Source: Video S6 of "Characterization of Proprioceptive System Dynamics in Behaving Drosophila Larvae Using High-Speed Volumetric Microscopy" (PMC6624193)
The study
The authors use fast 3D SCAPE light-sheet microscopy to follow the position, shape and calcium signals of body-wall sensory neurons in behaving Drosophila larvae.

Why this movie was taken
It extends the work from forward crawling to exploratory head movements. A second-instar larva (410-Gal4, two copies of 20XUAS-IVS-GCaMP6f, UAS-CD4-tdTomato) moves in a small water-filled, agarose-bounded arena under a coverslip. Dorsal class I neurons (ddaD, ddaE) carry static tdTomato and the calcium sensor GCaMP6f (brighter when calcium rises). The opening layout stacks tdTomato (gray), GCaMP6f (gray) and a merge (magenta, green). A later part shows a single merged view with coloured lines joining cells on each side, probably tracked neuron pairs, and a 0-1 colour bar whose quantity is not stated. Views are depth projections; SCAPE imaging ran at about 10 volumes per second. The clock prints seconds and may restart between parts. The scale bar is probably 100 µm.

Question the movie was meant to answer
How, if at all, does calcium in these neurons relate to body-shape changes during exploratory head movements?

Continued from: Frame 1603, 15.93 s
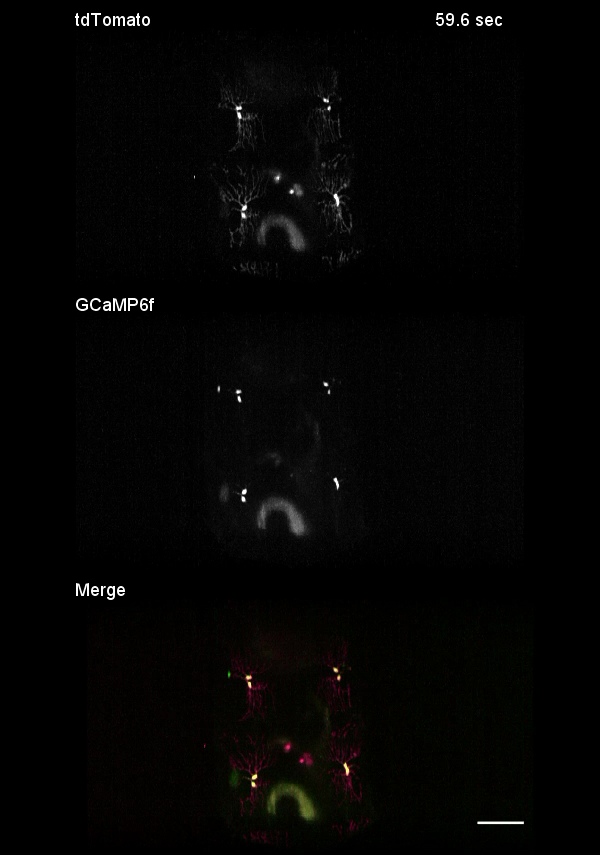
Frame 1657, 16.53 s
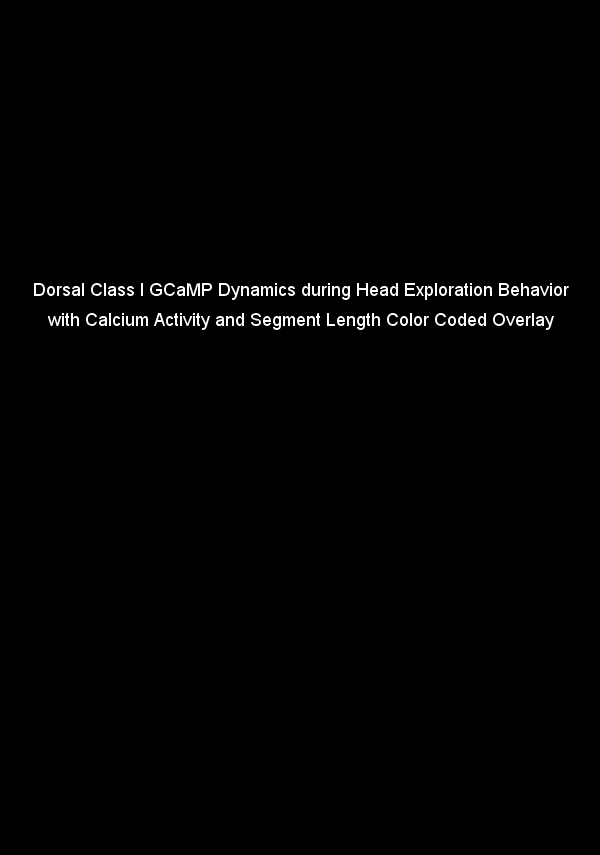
No new biology is visible here: the larva leaves view at rest, with open arbors and GCaMP6f almost confined to somata, and a title card introduces an overlay of calcium activity and segment length. The quiet state therefore cannot be followed past 59.6 s.

The title does clarify the next part. The lines joining cells along each flank probably report segment length, the variable I have been estimating from cluster spacing, while calcium activity is coded separately for the neurons. If local shortening loads the dendrites, calcium should rise as the adjoining segment shortens on that flank, and fall up to about a second after it lengthens again. The cases to watch are crowded clusters that stayed silent and third clusters that kept their signal after stretch. If the same recording is replayed, agreement would make my reading more quantitative but would not be independent confirmation.

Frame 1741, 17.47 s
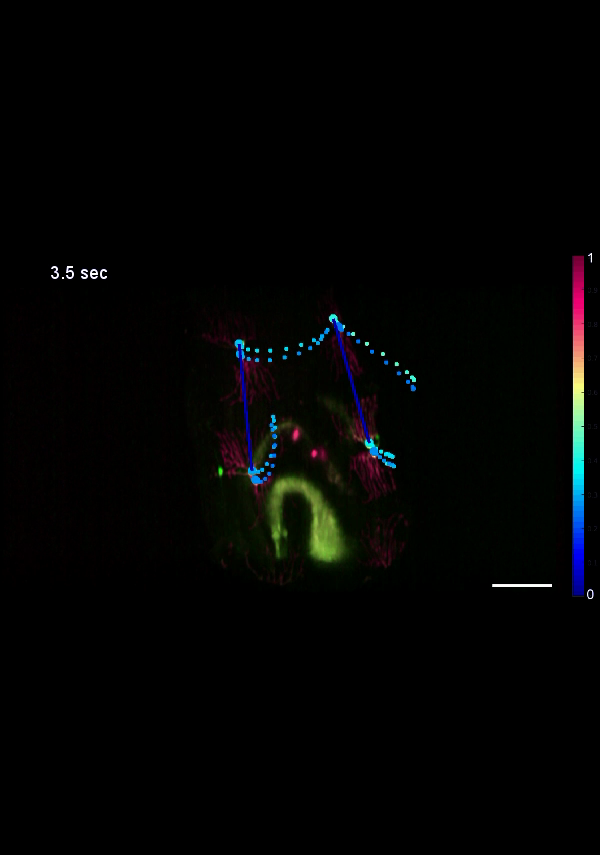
The larva straightens out of a head sweep, and its inside proprioceptors are stretched in two phases. The tracked inside segment lengthens slowly from about 100 to 130 µm by 2.8 s on the restarted clock, then jumps to about 210 µm by 3.5 s. The outer segment eases from about 185 to 170 µm before both flanks extend together. The line value falls as segments lengthen, so it probably codes shortening, normalised to rest.

Calcium does not simply mirror that length. The rear inside neurons rise from about 0.2 to 0.35–0.4 by 2.2 s, while their segment is already lengthening, then decline. Slow somatic calcium build-up or strain from the segment behind could explain this lag. Dendritic GCaMP6f in that cluster was present from the start and is largely gone by 3.5 s. This qualifies my prediction, since soma readings may trail the dendrites.

The gut loop slides forward during the fast extension, as it did at about 5–6 s on the first clock, so this is probably a replayed stretch of the same recording.

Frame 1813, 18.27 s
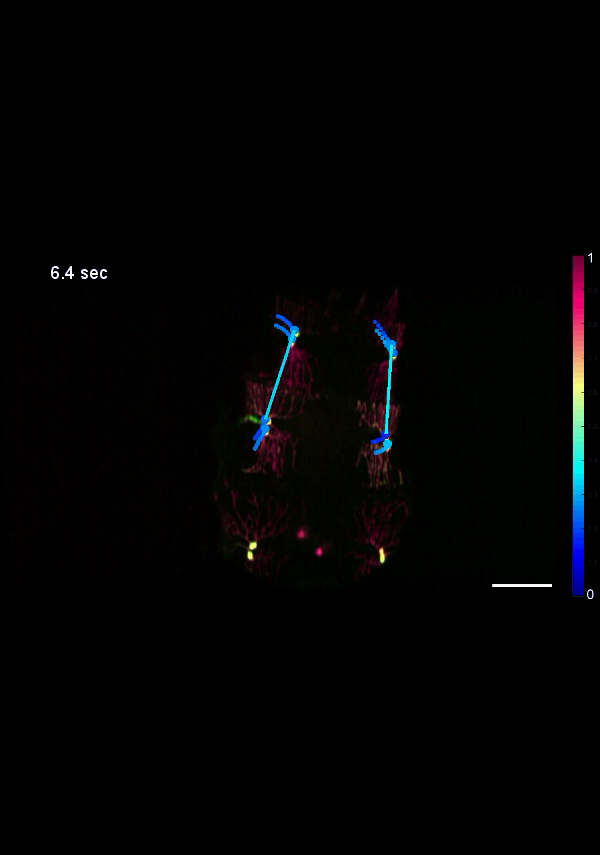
The larva extends and rests, then draws back its front segments and begins another head sweep, loading the inside proprioceptors first. Both tracked segments stay near 200–215 µm until about 5.5 s, while somatic calcium in the inside rear neurons declines from about 0.35 to 0.15, consistent with clearance after stretch. The inside segment shortens to about 170 µm at 6.0 s with the outer still near 190, and both reach about 155 µm by 6.4 s.

At that point the line values match, and both rear clusters gain dendritic GCaMP6f: strongly and in both arbors on the inside, more weakly and mainly in the forward-facing arbor on the outside. The inside cluster's spacing to the one behind is also smaller (about 185 versus 208 µm), so squeezing from both sides, or simply its head start, may explain the difference. Its somata still read only about 0.15–0.3, supporting dendrites leading somata.

The gut retreats before the shortening, as at about 7–9 s on the first clock, so this is a replay, not independent confirmation.

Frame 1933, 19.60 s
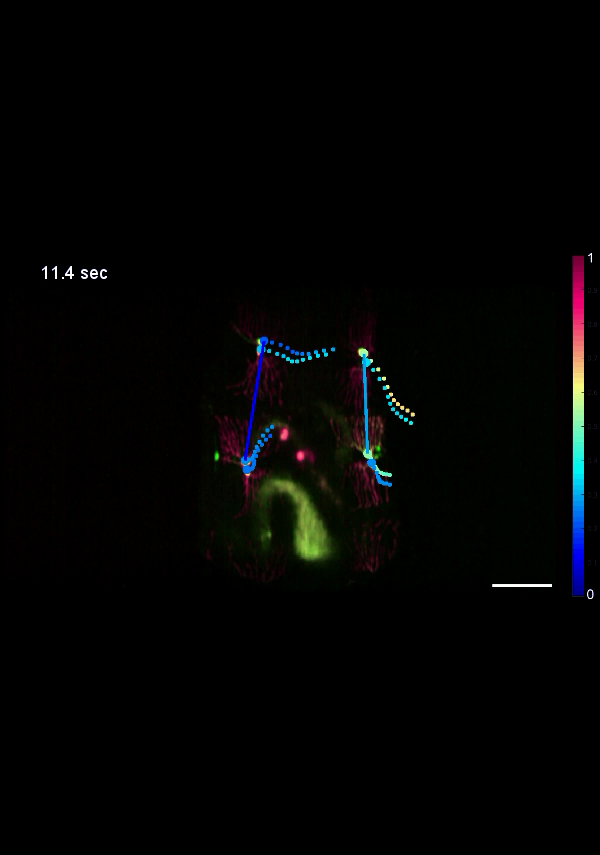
The larva deepens its head sweep until about 8.9–9.7 s, then straightens, and calcium peaks late, close to release. The tracked inside segment shortens from about 155 to 97 µm by 8.9 s and lengthens to 118 µm at 10.5 s and 170 µm at 11.4 s. The outer one stretches from about 155 to 180 µm, eases to 165, then reaches 200.

In the front inside cluster, one soma, probably ddaD, rises from about 0.2 to 0.6 by 10.0 s, while the segment is still held short, and stays near that during early relaxation; its neighbour stays near 0.35–0.4. Slow spread of calcium into the soma plus sensor kinetics could explain this lag. A front outer soma reaches about 0.45 during stretch, perhaps for the same reason.

In the inside rear cluster the rear-facing arbor dims early in the bend, but GCaMP6f in the forward-facing arbor remains strong at 10.5 s and is still clear at 11.4 s over an already opened arbor, as midline spots and gut slide forward. Dendritic signal here therefore outlasts the compression too.

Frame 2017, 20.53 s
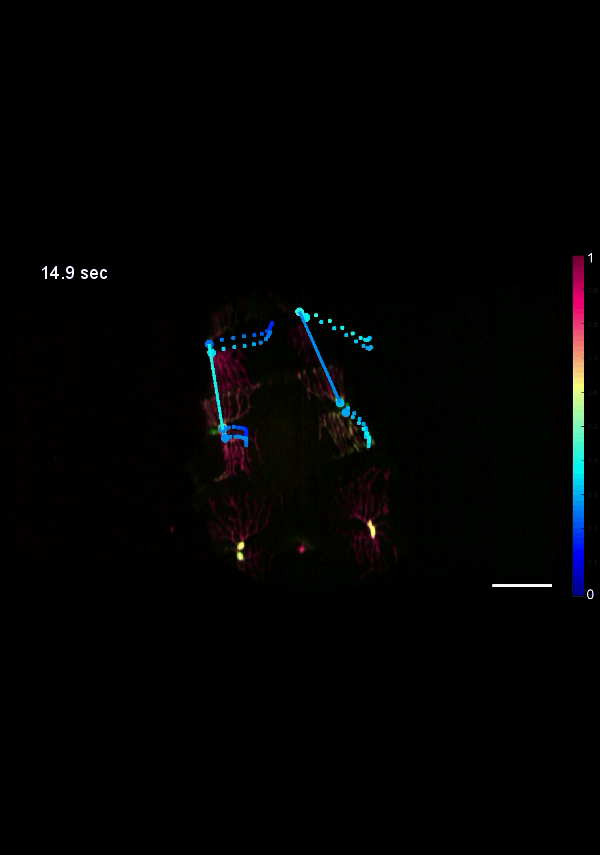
The larva finishes extending, shortens both flanks, then swings its head toward the flank that was outside in the last sweep, so recent history and bend direction separate. The front soma that had reached about 0.6 falls to roughly 0.4 by 12.6 s as its segment lengthens to about 190 µm, consistent with clearance.

That flank then shortens to about 150 µm by 14.3 s, against 170 µm opposite, and its rear cluster gains dendritic GCaMP6f in both arbors. By 14.9 s it is outside and re-lengthened to about 165 µm, yet its rear-facing dendrites stay bright while its somatic values ease, probably a trace of that earlier shortening. The new inside segment has reached about 145 µm, but its rear cluster shows weaker dendritic GCaMP6f, mainly in the forward-facing arbor, perhaps because the response lags.

The gut retreats by 13.2 s, again before shortening.

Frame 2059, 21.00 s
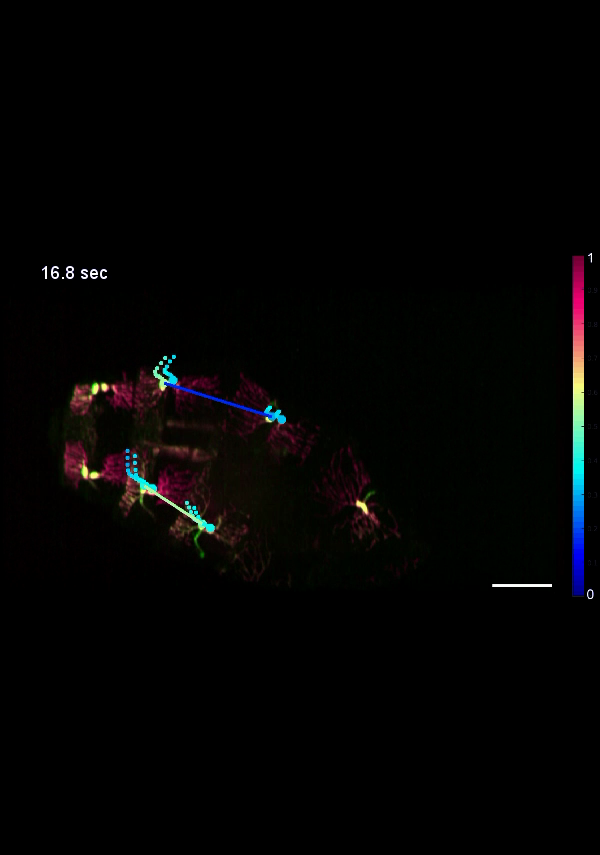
The larva swings its head further toward the flank that was already inside, and the delayed calcium response arrives there. The inside tracked segment shortens only from about 145 to 135 µm by 15.3 s, then holds, reaching about 120 µm at 16.8 s. Its rear cluster gains stronger GCaMP6f in both arbors by 15.3–15.5 s, and somatic values climb from about 0.25 to 0.35–0.4, supporting a lag after the earlier shortening. Opposite, the segment stretches from about 170 to 200 µm, and its rear dendrites lose their leftover signal by 15.7–16.2 s, as expected for clearance.

A front outer soma nevertheless rises to about 0.5 during this stretch. The segment ahead probably explains it: a further cluster pair emerges at 16.8 s only about 115 µm away outside and 100 µm inside, with compact forward-facing arbors carrying GCaMP6f. The front inside cluster's rear arbor, though compressed, stays mainly tdTomato.

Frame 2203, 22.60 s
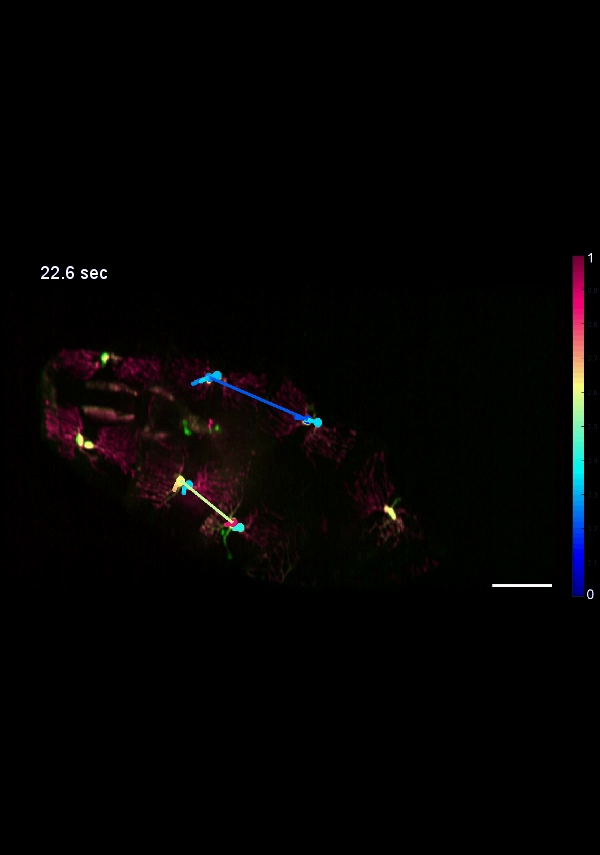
The larva draws its front end back hard, then releases it, but inside calcium outlasts the compression. By 18.7 s the inside segment shortens from about 125 to 90 µm and the outer from 195 to about 155 µm. Dendritic GCaMP6f brightens in the inside rear cluster's arbors and appears briefly in the outer rear cluster, fading there by 19.7 s as its segment lengthens.

One inside rear soma, the forward one and so probably ddaD, climbs from about 0.4 to 0.7 at 18.7 s and 0.85 by 19.7 s. It stays near that at 22.6 s, although its segment has eased to 115 µm and its rear arbor has dimmed. Because that is still far below the resting 210 µm, incomplete release plus slow somatic clearance could sustain it. The forward soma of the front inside cluster behaves alike, reaching about 0.7 by 20.2 s and easing to 0.6. In both clusters the rear-facing neighbour stays near 0.35–0.45, so the paired neurons differ despite sharing one segment.

The retraction, emerging front clusters and feeding-skeleton rods match 19–25 s on the first clock, a replay offset of about 2.4 s.

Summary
Dorsal class I neurons ddaD and ddaE monitor the deformation of each hemisegment. When body-wall muscles shorten a segment, dendrites fold and calcium probably enters through mechanosensitive channels. When the segment lengthens, arbors reopen and calcium clears.

At rest, somata carried GCaMP6f but dendrites almost none (54–59 s). During head sweeps, dendritic signal appeared mainly on the shortened flank. It swapped sides with the bend: mostly one flank in the sweeps before about 12 s, the other at 17–25 s, then both in turn at 29–30 s. When both flanks shortened in a nearly straight body it appeared on both (9.0 s), and front-end retraction did the same around 19–21 s. Re-extension removed it, often about a second late (26 s, 35–36 s), or slowly where shortening lingered (43–48 s).

The overlay, with its own clock, replays about 2.4–44.7 s of the same recording, offset by 2.4 s. Its line values rise as tracked segments shorten (high inside at 22.6 s, low after extension at 3.5 s). Over the whole overlay, forward-arbor GCaMP6f in the rear tracked clusters follows shortening best with a delay of about 0.6–0.8 s, and forward somata with about 1–1.7 s.

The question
The movie answers this largely for direction, less for the exact relation. Calcium generally rises where a segment shortens locally and falls after it lengthens, so a head sweep gives a left-right asymmetric signal. The flank swap at 17.7 s, the bilateral responses at 9.0 and 29.4 s and release by 26.3 s show this best; the overlay adds measured values. Length alone does not set calcium: some crowded clusters lit late (inside second cluster, 30.0–31.7 s), some signals outlasted stretch (14.0 and 35.0 s), and somata peaked near release (overlay 10.0 s). One animal, projected depth, a colour scale without units and no force control leave causation and the exact relation open.

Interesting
1. Paired neurons in one cluster differ. Near 22.6 s on the overlay clock the forward soma, probably ddaD, read about 0.85 and its neighbour about 0.4; in a deeper curl near 39 s a front pair read about 0.9 and 0.55. In one flank's third cluster the rear-facing arbor, probably ddaE's, lit as the segment began to shorten and then dimmed while the forward-facing arbor stayed bright through the bend (9–11 s and 29–32 s, first clock). They may encode different strain directions or phases. Confidence is moderate, because identities are inferred, reporter levels vary, and the opposite flank often lit its forward arbor first. Single-cell drivers with ratiometric imaging during controlled bending would test it.

2. Calcium may carry recent history. Dendrites stayed bright after stretch, and somata peaked late. This could be indicator decay, slow calcium spread or residual strain. I am confident of the lag, not its cause. Voltage imaging or electrophysiology during step stretches, compared with GCaMP6f decay, would separate these.

3. Visceral movement preceded shortening: gut and midline spots retreated while neuron spacing still held, before the shortenings near 9, 16, 28 and 37 s. Visceral movement or unseen rear contraction might shift fluid before the head sweep. Confidence in the order is moderate, since it recurred four times in one animal, but low in any cause. Whole-body imaging with labelled gut and muscle, plus muscle silencing, would test it.

